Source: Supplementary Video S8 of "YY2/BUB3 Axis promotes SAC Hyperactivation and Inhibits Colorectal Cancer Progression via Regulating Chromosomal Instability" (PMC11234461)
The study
The authors raise or lower the transcription factor YY2 and the checkpoint component BUB3 in HCT116 cells, a near-diploid human colorectal cancer line, and examine mitosis, chromosomal instability, survival and drug response.

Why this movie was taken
It is the BUB3 knockdown condition (shRNA expression vector) in a live-imaging series used to measure mitotic time; other movies show control cells and other treatments. Single panel, close view of a cell. The methods mention only Hoechst 33342, a DNA stain, added 30 min before imaging. The picture is shown in green, and the paper does not say what the green represents, so it is unsure whether it is Hoechst in false colour. Images were acquired every 5 min on an inverted fluorescence microscope; the movie plays one frame per 200 ms. The printed clock runs from 00:00 to 00:50, most likely hours:minutes. No scale bar in the frames seen.

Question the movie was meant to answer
How does a cell with reduced BUB3 go through mitosis, and how long does it take?

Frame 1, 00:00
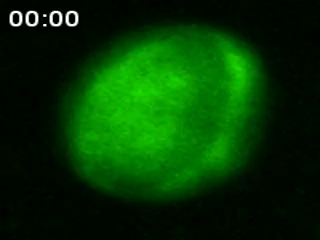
This HCT116 colorectal cancer cell, depleted of BUB3, is being followed to see how it divides with a weakened spindle checkpoint. In human cells generally, kinetochores not yet attached to spindle microtubules use BUB3, docked on phosphorylated KNL1, to recruit BUB1 and BUBR1. BUB3 and BUBR1 also join MAD2 and CDC20 in the mitotic checkpoint complex, which restrains APC/C (PMC9147866). Once attachment is complete, APC/C triggers destruction of securin and cyclin B; separase then cuts cohesin, sister chromatids part and the cell exits mitosis. With less BUB3, the brake should be weaker, predicting a shorter mitosis and more segregation errors, although BUB3 also supports the switch to end-on attachment (PMC9147866), so a delay is possible.

At the start, the cell shows no chromosome plate, no separated chromatid masses and no cleavage furrow, so division has not visibly begun. In the study's control cells the label is strongest on chromatin, as a DNA stain should be, and other cells of the series also show a weaker cytoplasmic signal. On that basis the smooth oval is probably the whole cell, the broad brighter domain the nucleus or still unresolved chromatin, and the brighter rim cytoplasm. No nuclear boundary or single chromosomes are resolved, so the cell could be in interphase, prophase or very early prometaphase.

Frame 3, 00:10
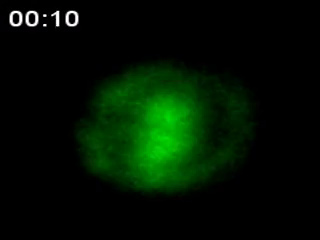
The cell has reorganised into a configuration that fits mitosis, probably with its chromosomes congressed to a plate. The broad, diffuse signal of ten minutes ago has given way to a thick band across the short axis, flanked by dimmer zones and a faint periphery. Because the label marks chromosomes in the study's control cells, the band is most likely condensed chromosomes gathered to the spindle equator by kinetochore motors and microtubule pulling. The dimmer zones would be the spindle regions on either side, and the faint surround cytoplasm. The plate looks thick, which could mean that some chromosomes are still aligning, that it is tilted, or that it is out of focus.

There is no furrow and no second chromosome mass, so sister chromatids have not visibly parted. BUB3 depletion has therefore not prevented chromosomes from congressing in this cell, even though BUB3 helps kinetochores make end-on attachments in human cells (PMC9147866). The weaker overall signal and smaller outline may partly reflect focus or display, since the background has been cut to black here. Reaching a plate within ten minutes is quick, but a wild-type cell from the same study did so too, so it does not show that BUB3 loss shortened checkpoint arrest.

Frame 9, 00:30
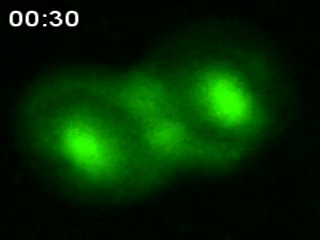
The cell held its chromosomes in a plate until at least 00:20 and then entered anaphase, so its sister chromatids parted between 00:20 and 00:30. At 00:20 there was still a single band, more compact and standing out more from the cytoplasm than at 00:10, and turned by about 50 degrees, as when a spindle or rounded cell rotates in metaphase. APC/C must have become active by the time sisters separated, probably some minutes before. Now two compact masses lie far apart, roughly parallel to the 00:20 plate, as chromatid sets look when kinetochore fibres shorten and the spindle elongates. The cell has lengthened with them and indents on both flanks of its equator, its waist about 85% of the lobe width, probably where RhoA-driven actomyosin is starting a furrow.

Segregation may not be clean: a fainter equatorial zone with two swellings lies between the masses, clearly brighter than the gaps on either side. Control and BUB3-overexpressing cells at a similar anaphase spacing in this study show no such equatorial peak. If it is DNA, it is probably lagging chromosomes, either unattached when a weakened checkpoint permitted anaphase or held merotelically, an error the checkpoint detects poorly. Cytoplasm where the two rounding lobes overlap could look similar.

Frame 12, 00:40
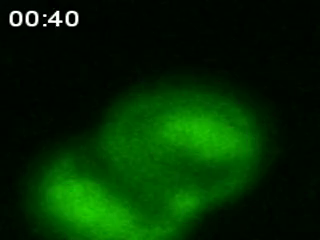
The cell appears to be moving from anaphase into telophase, with its chromosome sets no longer pulling apart. The two masses are broader, standing out less from the cytoplasm, and about a tenth closer than at 00:30, although one lies partly outside the view, so the spacing is approximate. Broadening fits chromatin starting to decondense as falling CDK1 activity and phosphatases reverse mitotic phosphorylation, probably while nuclear envelopes re-form; in control cells of this study the sets also broaden and dim in the ten to fifteen minutes after separation. The whole cell has shifted and turned, so tilt or defocus could also blur and shorten the picture. The equator is still indented on the flank in view; the other flank is cut off, and completed cytokinesis is not shown.

Where two swellings lay between the sets, one compact spot remains, now well off the division axis near the cell's edge. It appears to lie on the fully visible daughter's side of the dark cleft between the lobes. The other swelling is no longer distinct and may have joined a mass, blurred or left focus. If the spot is DNA, it may be a lagging chromosome that could be enclosed as a micronucleus, but its link to either earlier swelling is not certain. No micronucleus is resolved yet, and one cell cannot tie the error to BUB3 loss.

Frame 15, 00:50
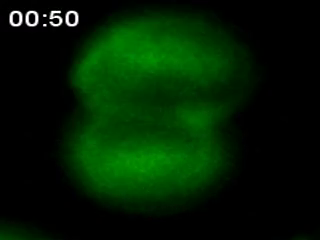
The cell is in telophase with cytokinesis under way but unfinished. Both flanks of the equator are indented, which fits an actomyosin ring, yet the waist stays broad, at about 80 to 90% of the lobe width, hardly different from 00:30, and the two lobes share one outline. Anaphase began 20 to 30 minutes ago, so that is little ingression for a human cell, though blur, tilt or overlapping lobes could hide a deeper furrow. In a BUB3-depleted cell with extra YY2 from this study, a dark gap already lay between the daughters ten minutes after early anaphase was seen. The chromosome sets here are longer, more diffuse bands, consistent with further decondensation. They look about a quarter closer together than at 00:30, perhaps through spindle disassembly or because the cell has turned again.

A faint spot again lies beside one furrow edge, but it now sits nearer the other daughter's set than at 00:40 if the cell turned the short way. It may therefore be the same lagging chromosome shifting with the furrow, or cytoplasm gathered there; no separate nucleus is resolved.

This cell went from a plate at 00:10 and 00:20 to telophase without a long arrest. Control cells in this study kept a plate for 30 minutes or more, so the passage here looks short, as a weakened checkpoint predicts, though single cells cannot establish a difference.

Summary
In human cells generally, BUB3 helps unattached kinetochores generate the signal that restrains APC/C, so cohesion and cyclin B persist until chromosomes attach (PMC9147866). Here a BUB3-depleted HCT116 cell went from no visible division (00:00) to a probable metaphase plate (00:10) that was still present, more compact and rotated, at 00:20; the label marks chromosomes in the study's control cells. Sister chromatids parted between 00:20 and 00:30, presumably after APC/C freed separase to cut cohesin, leaving two compact sets far apart in an elongated, indented cell. A fainter equatorial zone with two swellings lay between them, possibly lagging chromatin. At 00:40 the sets were broader, as expected if falling CDK1 activity lets chromatin decondense, although defocus could look similar; one spot remained between the lobes near the cell edge. At 00:50 both flanks were indented but the waist was hardly narrower than at 00:30, the lobes remained joined and a faint spot lay beside the furrow. The cell therefore progressed without a long metaphase arrest, possibly with a segregation error, and completed cytokinesis was not shown.

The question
The movie answers partly. This cell shows a plate at 00:10 and 00:20, has separated its chromosomes by 00:30 and reaches telophase (00:40 to 00:50), so reduced BUB3 did not prevent alignment or anaphase. If the clock reads hours:minutes, images are 10 minutes apart: the plate arose between 00:00 and 00:10 and anaphase began between 00:20 and 00:30, so the plate lasted 10 to 30 minutes. If 00:00 precedes nuclear envelope breakdown, breakdown to anaphase also took under 30 minutes; if the cell was already mitotic, that interval is unknown. In the study's control movies, a wild-type cell went from an intact-looking nucleus at 00:00 to anaphase between 00:40 and 00:45, and the wild-type and vector-type control movies each show a plate for about 30 minutes or more. The BUB3-depleted cell is therefore faster than both, as a weak checkpoint predicts, but it is one cell, its mitotic entry is not resolved, and coarse sampling and natural variation leave the cause unproven. Full mitotic time cannot be measured because completed division is not seen.

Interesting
1. An equatorial signal at 00:30 is absent from control and BUB3-overexpressing anaphases of this study, and a spot is seen near the furrow at 00:40 and 00:50. These could be a lagging chromosome or fragment, or cytoplasm where the lobes overlap. I am moderately sure the 00:30 signal is real, less sure it is DNA, and unsure the later spots are one object, since the spot lies nearer different daughters in the two images if the cell turned the short way. H2B and centromere markers, followed into G1, would test its identity and whether it forms a micronucleus.

2. The furrow remains broad 20 to 30 minutes after anaphase began, its waist still over four-fifths of the lobe width. Ingression may be slow, perhaps because of trapped chromatin or light stress in stained cells. Confidence is low, since tilt or overlapping lobes could hide its depth. Z-stacks with anillin or myosin markers, low light and BUB3 rescue would test this.

3. The chromosome sets appear roughly a quarter closer at 00:50 than at 00:30, whereas sets in a wild-type cell and a BUB3-overexpressing YY2-knockout cell stayed as far apart or moved farther over a similar time. Spindle disassembly or cell rounding could bring them together; if the furrow later regressed, a binucleate cell would result. Confidence is low because the cell turned. Three-dimensional tracking with tubulin and membrane markers beyond 00:50 would distinguish these.

